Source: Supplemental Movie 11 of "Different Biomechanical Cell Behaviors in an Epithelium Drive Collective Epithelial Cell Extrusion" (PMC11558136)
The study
The authors mix epithelial cell lines with different mechanical properties in flat cultures and ask how the level of the polarity protein aPKCi (atypical protein kinase C iota) and the mechanics of each cell type affect how the tissue is arranged.

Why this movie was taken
It was used to follow nuclei and measure cell movement in and around a group of one cell type surrounded by the other. The culture is a monolayer of human mammary MCF-10A cells mixed with 10% canine kidney MDCKII cells carrying doxycycline-inducible GFP-aPKCi. The supplement says four days post-seeding; the main text says day 9 for this experiment. Two panels without labels: left, apparently transmitted light; right, spinning-disk fluorescence, apparently the blue DNA dye that marks nuclei in both cell types. GFP does not appear to be shown, so cell identity is not colour-coded. One frame every 10 min, 109 frames (about 18 h if none were dropped); no clock. Scale bar 100 µm.

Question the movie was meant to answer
How do cells and their nuclei move over time within the group, at its edge and in the surrounding layer, and does the arrangement change?

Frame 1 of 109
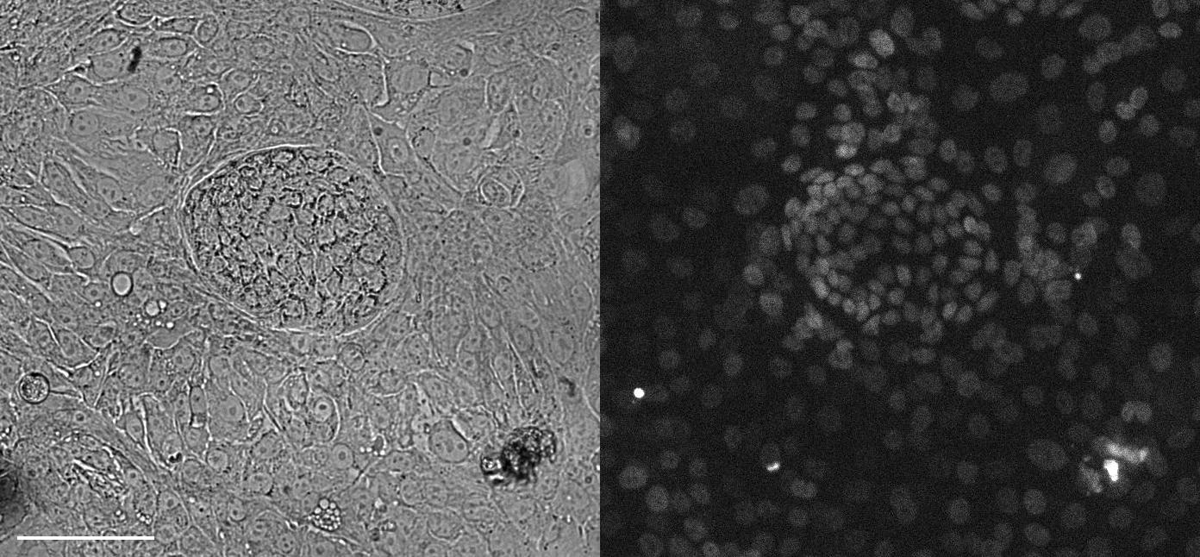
Two epithelia share one sheet here: human MCF-10A cells and a minority of canine MDCKII cells carrying inducible GFP-aPKCi. In other work, MDCKII cells form tight junctions and polarised, columnar layers, whereas MCF-10A cells polarise less completely in flat culture and tend to stay spread and motile. Cells in such a sheet pull on neighbours through cadherin junctions and actomyosin, and aPKCi, an apical polarity kinase, can shift that balance. Differences in tension, adhesion or motility could therefore sort the two types, and the movie tests whether a sorted group holds its place, flows or mixes.

At the start the populations already look segregated. A compact oval island, roughly 160 by 135 µm, holds small, crowded nuclei and strongly textured cells; it is probably MDCKII, given their minority, though no marker here confirms it. Around it, probably MCF-10A cells are broader, with larger, sparser, dimmer nuclei. The smooth, rounded boundary suggests tension along the interface or compression by the surrounding cells, but shape alone cannot separate these. Some outer cells lie elongated along the rim, and nuclei crowd just outside parts of it, perhaps where cells pile up or overlap. A few very bright, condensed bodies are probably dead cells. Motion cannot be judged yet.

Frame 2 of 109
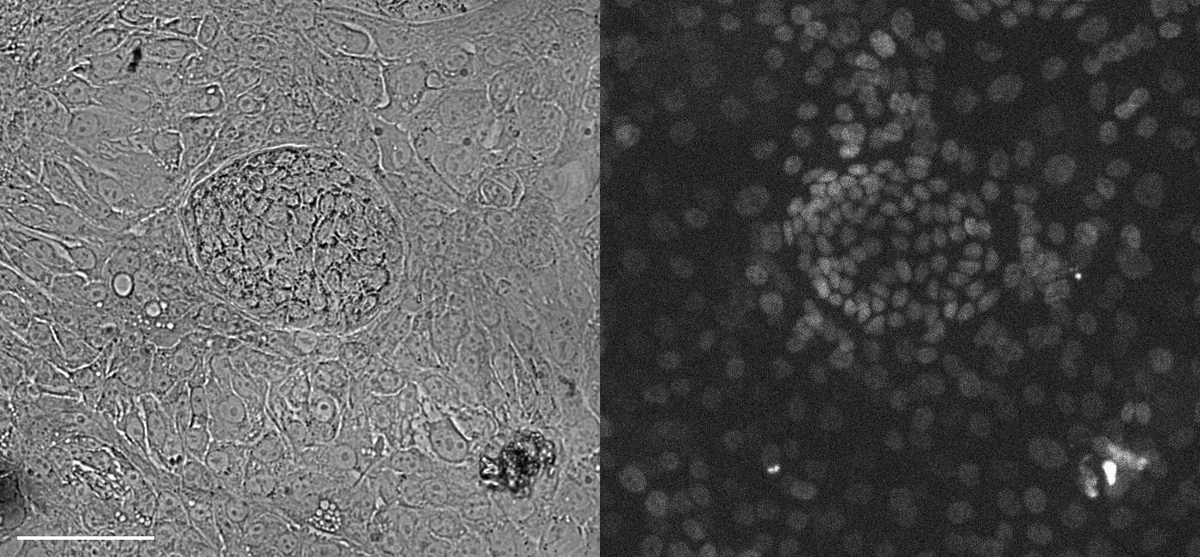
Over these ten minutes the sorted arrangement holds. The island keeps its smooth rim and its place, and its nuclei stay in almost the same pattern, so the cells inside are not visibly exchanging neighbours. That fits a crowded, well-joined epithelium, although one interval is too short to tell a jammed group from a slowly moving one. The fine relief across the island has changed more than its nuclei have. The cells may be remodelling their upper surfaces, but a small focus shift could look the same.

Outside the island, the spread cells adjust their borders, for example just beyond the rim, while their nuclei move only a few micrometres at most. This suggests local edge activity and pulling between neighbours, with no coordinated flow yet.

One rounded, granular body in the surrounding layer has gone, along with its intensely stained, condensed DNA. It was probably a dead cell, loosely attached on top, that drifted away.

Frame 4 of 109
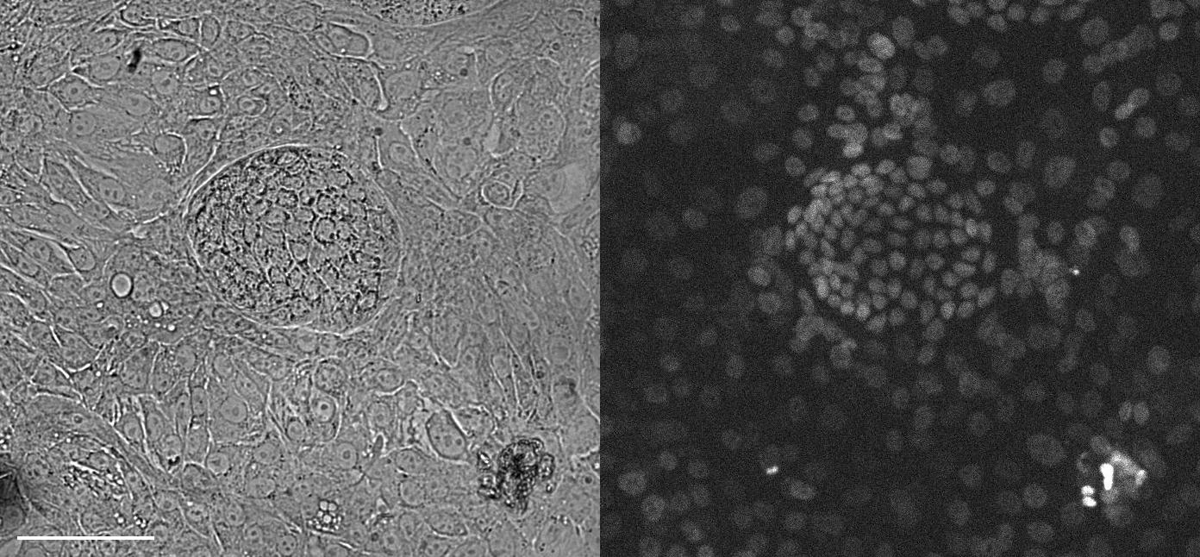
The island's cells keep their neighbours over these twenty minutes. Its nuclei can be matched one for one across most of the group and shift by only a few micrometres, so slow jostling fits better than flow or mixing. The ragged relief has resolved into a cobblestone of rounded outlines, each about the size of one cell, as expected of tightly packed epithelial cells with domed tops. This agrees with the MDCKII assignment without proving it. Such a fast change across the whole island, over a nearly fixed nuclear pattern, probably owes much to focus, which weakens my earlier idea of surface remodelling.

Outside, the spread cells adjust their borders slightly, and the crowded nuclei beside the island stay clustered, so neither side is invading the other.

In the distant clump of dead cells, two compact, intensely stained bodies appear within the first ten minutes and persist. They are probably condensed chromatin, brought into view as loose debris shifted; fresh fragmentation of a dying nucleus is less certain.

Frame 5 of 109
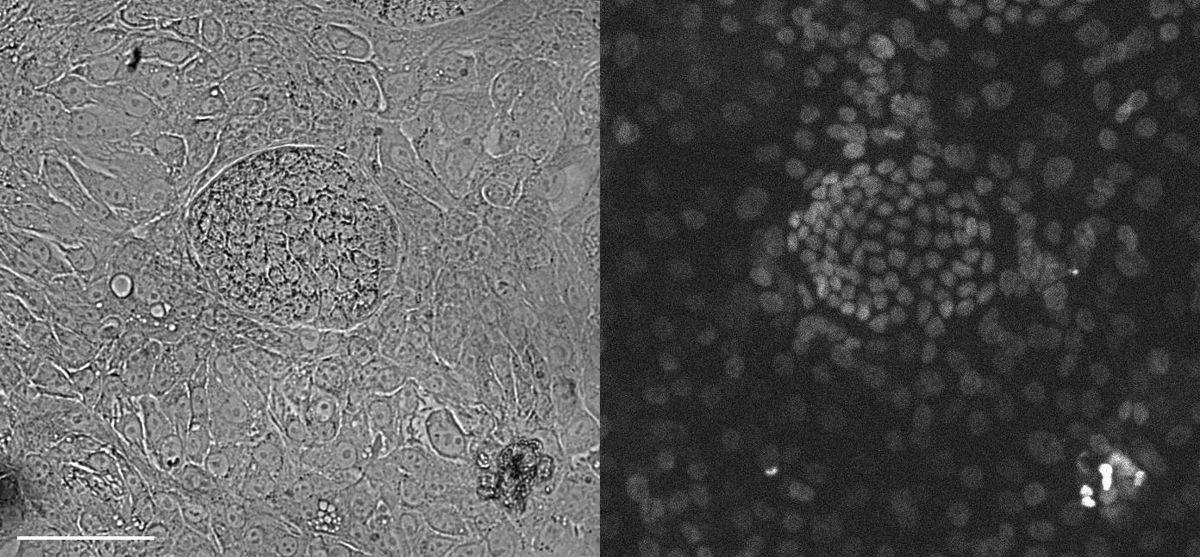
The island stays locked in its arrangement over these ten minutes. Its cells keep the same neighbours, since nearly every nucleus can be matched, mostly with shifts near the measurement limit. The largest steps, about 3 µm, occur in a few nuclei at one end of the rim and near the opposite side. They share no common direction, so this is probably local jostling within crowded, joined cells, with no sign yet of rotation or flow. The cobblestone of domed outlines also persists, so it is probably how this packed layer normally looks in good focus.

In the surrounding sheet, one nucleus in the cluster above the island goes from roundish to narrow, elongated and brighter. Neighbours may be squeezing it, or it may have tilted or overlapped another nucleus; only its persistence would show a real shape change. The spread cells otherwise hold position, and neither population crosses the boundary.

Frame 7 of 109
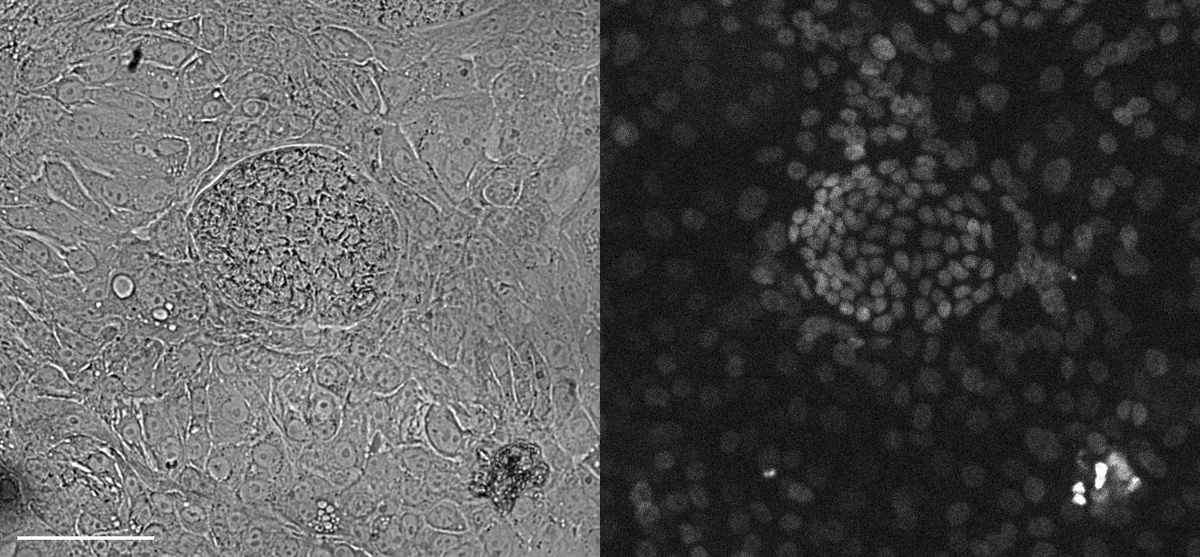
The island keeps its neighbours over these twenty minutes, but its cells now drift together more than they jostle. Neighbouring nuclei tend to move in similar directions, as expected when junctions pass forces from cell to cell. Since the start, nuclei along the rim away from the debris have moved about 5 µm inward, so slow compaction may already have begun there, with no clear rotation. On the side facing the debris, most nuclei keep their relative positions. One rim nucleus there narrows progressively and lies along the boundary, perhaps squeezed between neighbours or pulled along the edge, although tilting could look similar. The rounded cell outlines become ragged again over this stable nuclear pattern, so their sharpness is not a dependable guide to cell shape.

A smooth, pale bulge appears at the rim nearest the scale bar, with no matching condensed DNA. It is probably a bleb or an adherent fragment rather than a dying nucleus.

Outside, a small, bright DNA fragment beside the nuclear cluster flanking the island moves about 4 µm, and a large nucleus in that cluster shifts the same way, so a living cell may be carrying it. The dead clump slides about 5 µm while nearby nuclei barely move, which suggests loose attachment. The narrow nucleus noted above the island is no longer distinct, so a lasting shape change is unsupported.

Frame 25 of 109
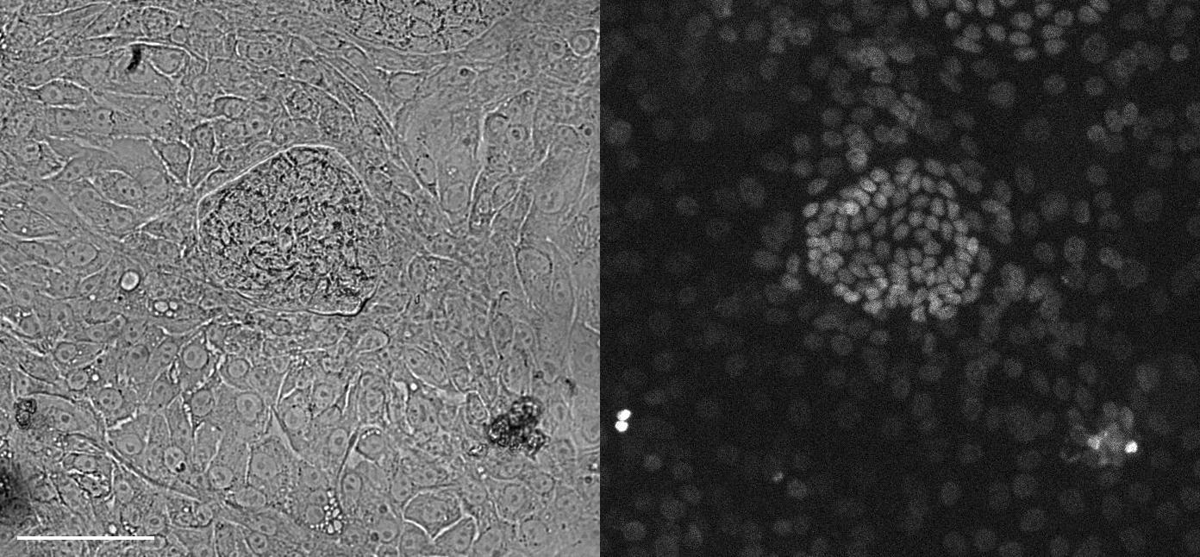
Over these three hours the island both compacts and turns as one body. From about two hours into the movie its nuclei swing together clockwise, by roughly 15° in two hours and at about 7 µm per hour early in the turn, while most tracked neighbours stay together. The surrounding layer turns much less, so the island slips within it. In other work, MDCK sheets confined to discs 100–200 µm wide rotate like solid bodies, which depends on cell–cell adhesion [PMC9943890]; the soft ring of outer cells may act as such a confinement here.

The island's width falls from about 150 to 135 µm and its height slightly less, while nuclei crowd more closely. The side facing the nuclear cluster had drawn in by two hours; the opposite side pulled in several micrometres near the end. Contractile tension within the island or along its rim could do this, as could pushing by the surrounding cells; the straighter edges and corners suggest uneven forces.

The surrounding layer follows without an obvious gap, and the flanking nuclear cluster shifts inward. A second dense group with small nuclei has moved or spread roughly 20 µm toward the island.

A paired, condensed body leaves the dead clump and travels hundreds of micrometres in under an hour, far too fast for crawling, so it is loose debris.

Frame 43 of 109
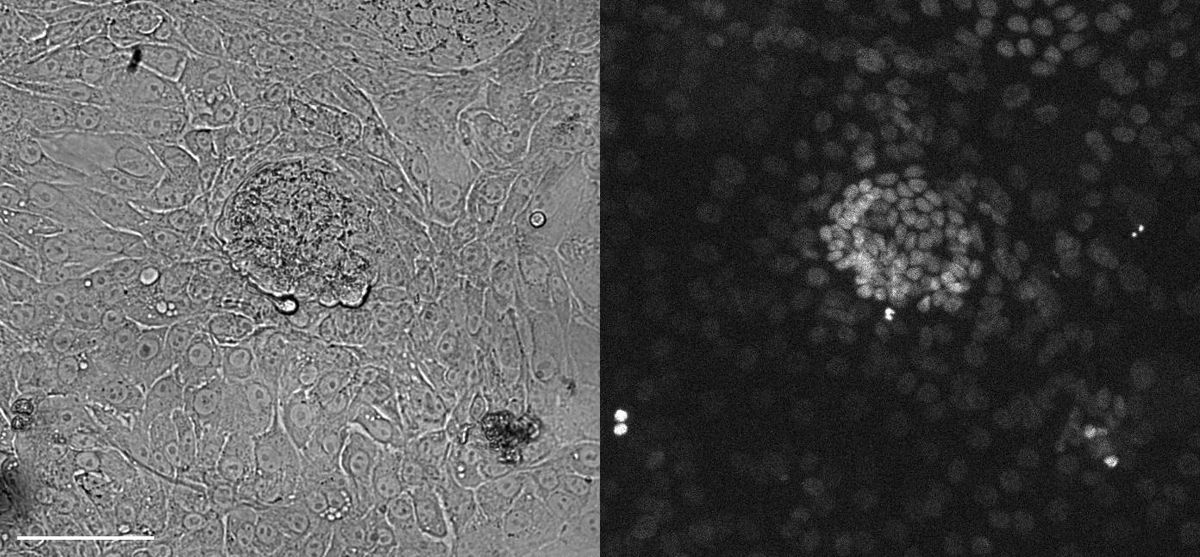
The island first swings back and then mainly contracts. During the first two hours its nuclei turn together the other way, undoing most of the earlier rotation, and then the turning stops. Reversals of collective rotation are known in confined MDCK cells, where they have been linked to cell division [PMC9943890]; no cause is visible here. The island shrinks to roughly 110 µm across, drawing in most on the side away from the debris. Nuclei there and along the side facing the scale bar now overlap and blur together, and their DNA signal is about 1.5 times that on the opposite side, after being about equal at the start of the interval, so cells are probably being squeezed taller or stacked. The surrounding cells close up behind without a visible gap, so tension within the island, pushing from outside, or both remain possible.

In the last hour, the smooth rim on the scale-bar side breaks into rounded lobes. One cell there probably dies and is expelled: a bright nucleus at the edge is followed within ten minutes by condensed DNA about 10 µm outside it, which brightens and splits into pieces as a rounded body forms around it. This looks like apoptosis, perhaps triggered by crowding, as in other epithelia. One death cannot explain the shrinkage. The second dense group stays looser and extends farther into view.

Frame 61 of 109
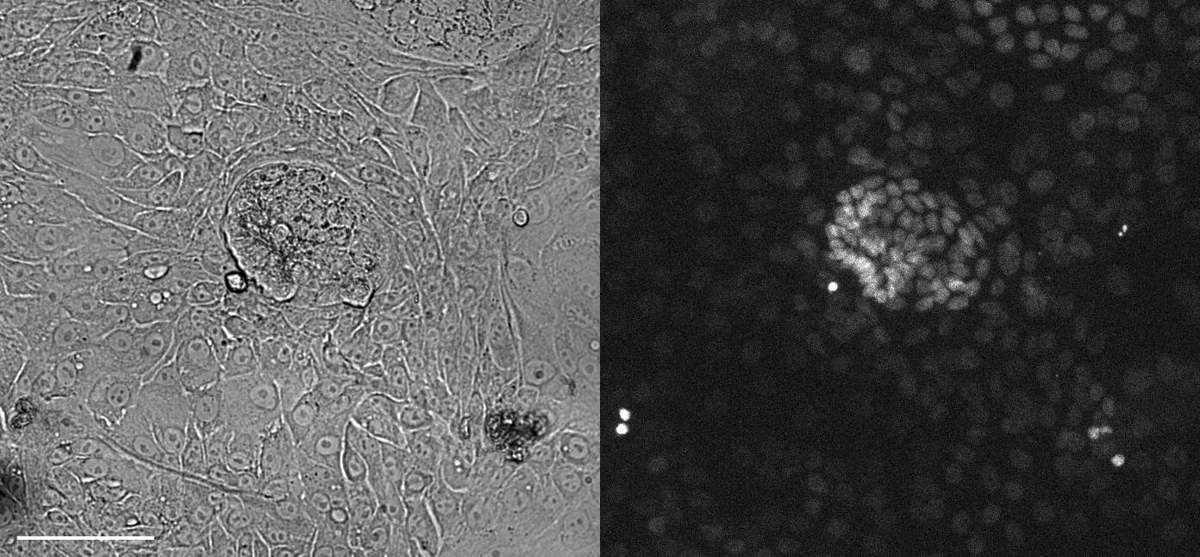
The island's shrinkage has largely stalled, its nuclei are slowing down, and it is now changing shape. Island nuclei shift a median of 3–4 µm in an hour, down from 5–6 µm during the previous three hours, while ten-minute steps farther out in the surrounding layer hardly change, so the island is becoming more solid-like as it crowds. It stays about 110 µm across, while the rim opposite the debris and toward the scale bar flattens and draws in and the debris side bulges slightly outward. On the inward-drawn side, elongated nuclei crowd into a dense, overlapping band, some pointing inward, and dark creases converge on a spot inside the island. The layer there is probably thickening, puckering or folding, perhaps through apical actomyosin contraction or compression, although a single focal plane cannot show height. Nuclei on the debris side remain separate, so the load seems uneven. A notch persists between two rim lobes.

The expelled cell's DNA fragments become one compact body, which lingers by the rim, moves about 30 µm within ten minutes, then settles against another part of the rim. It is therefore loose, which supports expulsion.

Elongated outer cells still wrap the rim without a gap, and neither population visibly invades the other.

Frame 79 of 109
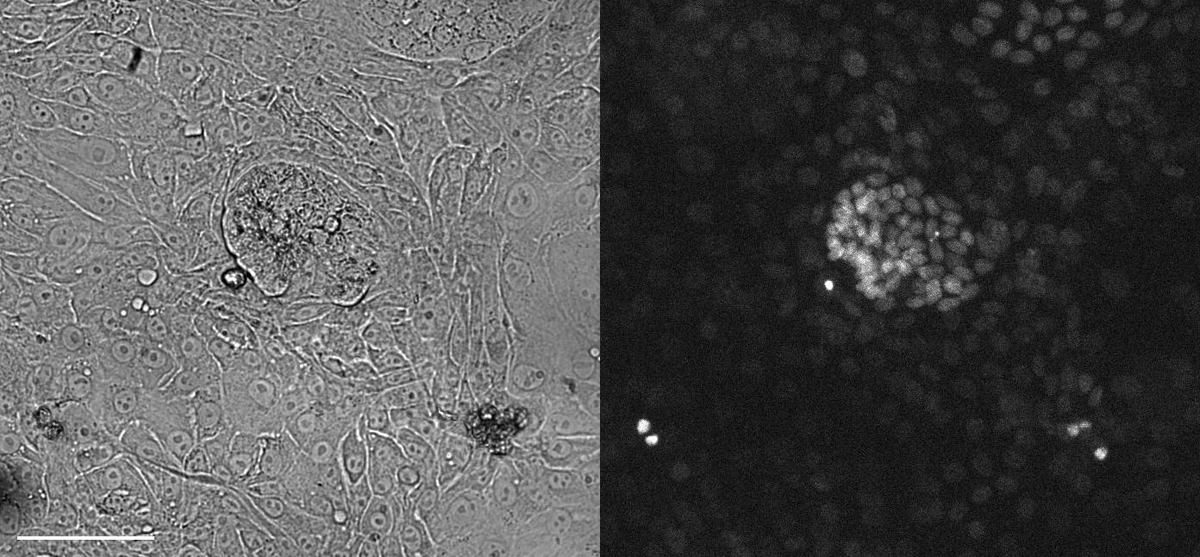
The island has settled into a compact, sorted state: over these three hours it neither shrinks much further nor spreads back, staying about 110 to 115 µm across, and its nuclei shift only about 2 µm in an hour, less than those farther out. The forces on it are probably near balance, with crowded cells resisting more compression, although the frames cannot measure load. The dense band still overlaps: its DNA signal stays nearly twice that of the opposite side, and dark creases persist along its inner side, more as a line than a single spot. The puckering noted earlier has therefore lasted, and a stable fold or stacked layer is plausible, although only depth imaging could show it.

A small rounded body with paired condensed DNA drifts in across the surrounding layer, covers roughly 100 µm within about twenty minutes, and settles on the island, where it stays. It is a loose apoptotic fragment from elsewhere, so it does not report a new death inside the island. The body expelled earlier has stayed against the rim, so it is now attached.

Outside, narrow cells remain bundled alongside broad, spread ones. The dead clump moves about 15 µm toward the bundle and a neighbouring spread cell's nucleus shifts the same way, so the sheet may be carrying it. Neither population visibly invades the other.

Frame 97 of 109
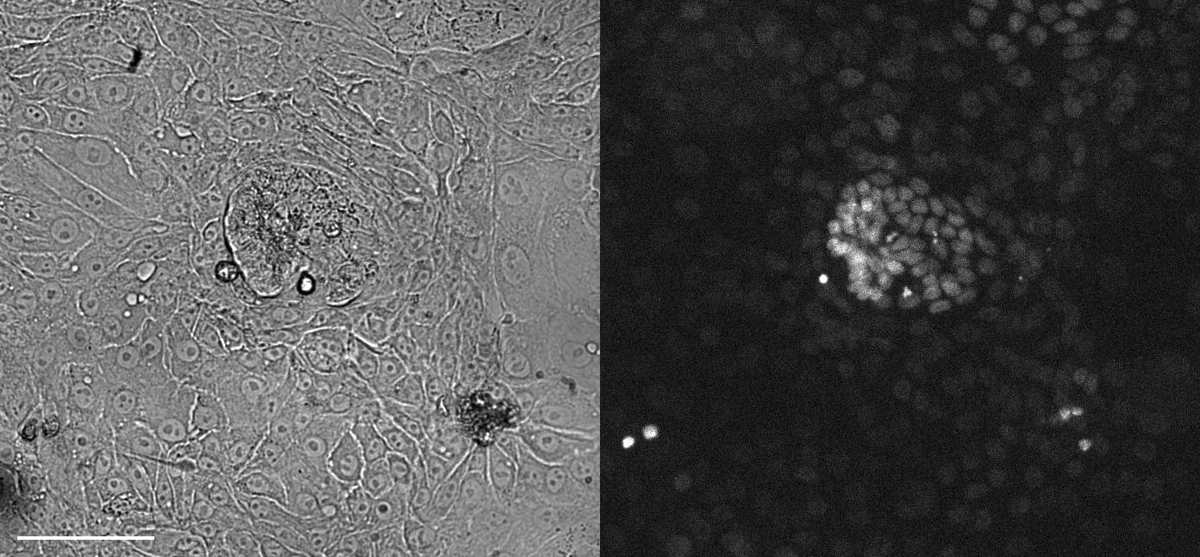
The island remains compact and sorted, still about 110 µm across and nearly motionless inside, but it is losing another cell at its edge. Within the first two hours a crumpled structure at the notch on the scale-bar side rounds up, and over the next twenty to thirty minutes DNA condenses at the same place into a three-lobed mass that persists for the last hour. This in-place sequence fits a second apoptosis better than a drifting dead cell, and its position fits local stress or crowding at the rim. The other rim cells stay joined, and nuclei still overlap in the dense band. Near the island's middle, two small condensed pieces come together as a short bright bar in the last frames; this could be a mitotic plate or condensed debris.

Outside, the dead clump moves about 12 µm toward the island's side of the sheet, and cell borders now radiate from it. This strengthens the idea that living cells hold and pull it, perhaps while trying to clear it. The second dense group's leading nuclei shift by only a few micrometres. Neither population visibly invades the other.

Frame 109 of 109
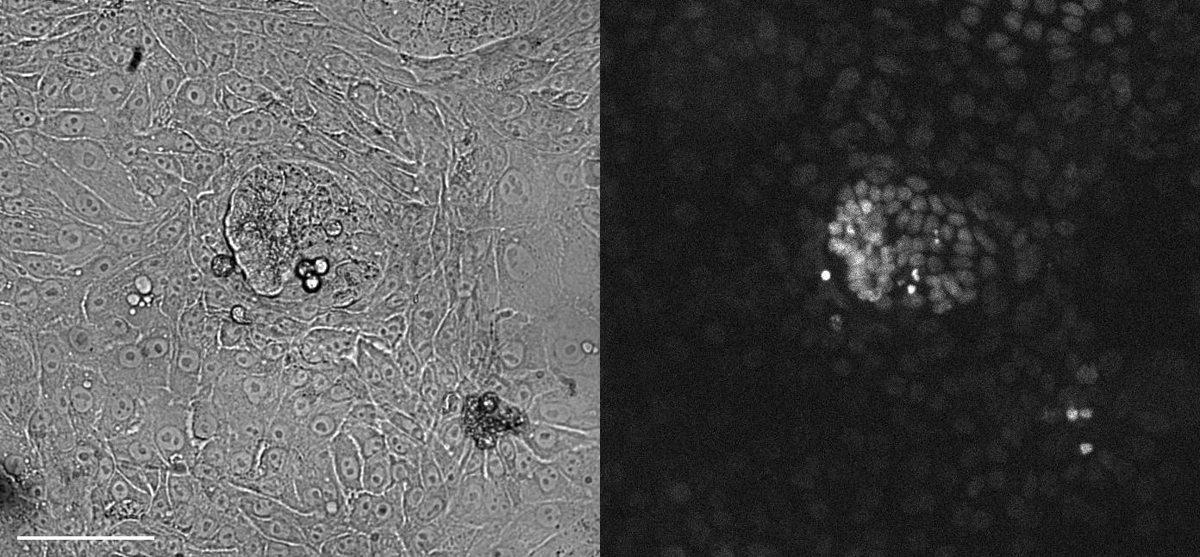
The island ends the movie compact and sorted, but it loses another cell beside the earlier death at the notch. A bright nucleus there condenses into an irregular streak within about ten minutes. Over the next ten it breaks into pieces as a second rounded body appears, which then splits into smaller ones. This sequence fits apoptosis better than a drifting dead cell. Repeated death here suggests local crowding or stress, or effects of the dying neighbour.

Just outside the rim, a dim nucleus, probably MCF-10A, becomes speckled as a rounded body forms over the last half hour. This is probably also early apoptosis, although entry into mitosis is possible.

In one rim lobe, nuclei more clearly ring a darker centre, perhaps a fold or thickened edge. The earlier bright bar rounds within ten minutes into a compact spot about 5 µm wide, then is lost among overlapping nuclei within the hour. No clear pair of daughters separates, so neither mitosis nor condensed debris is favoured.

Across about 18 hours, the island turned one way and back while it contracted, then held with little internal movement. The outer layer stayed in contact, with no visible mixing. These panels cannot say whether aPKCi drives this.

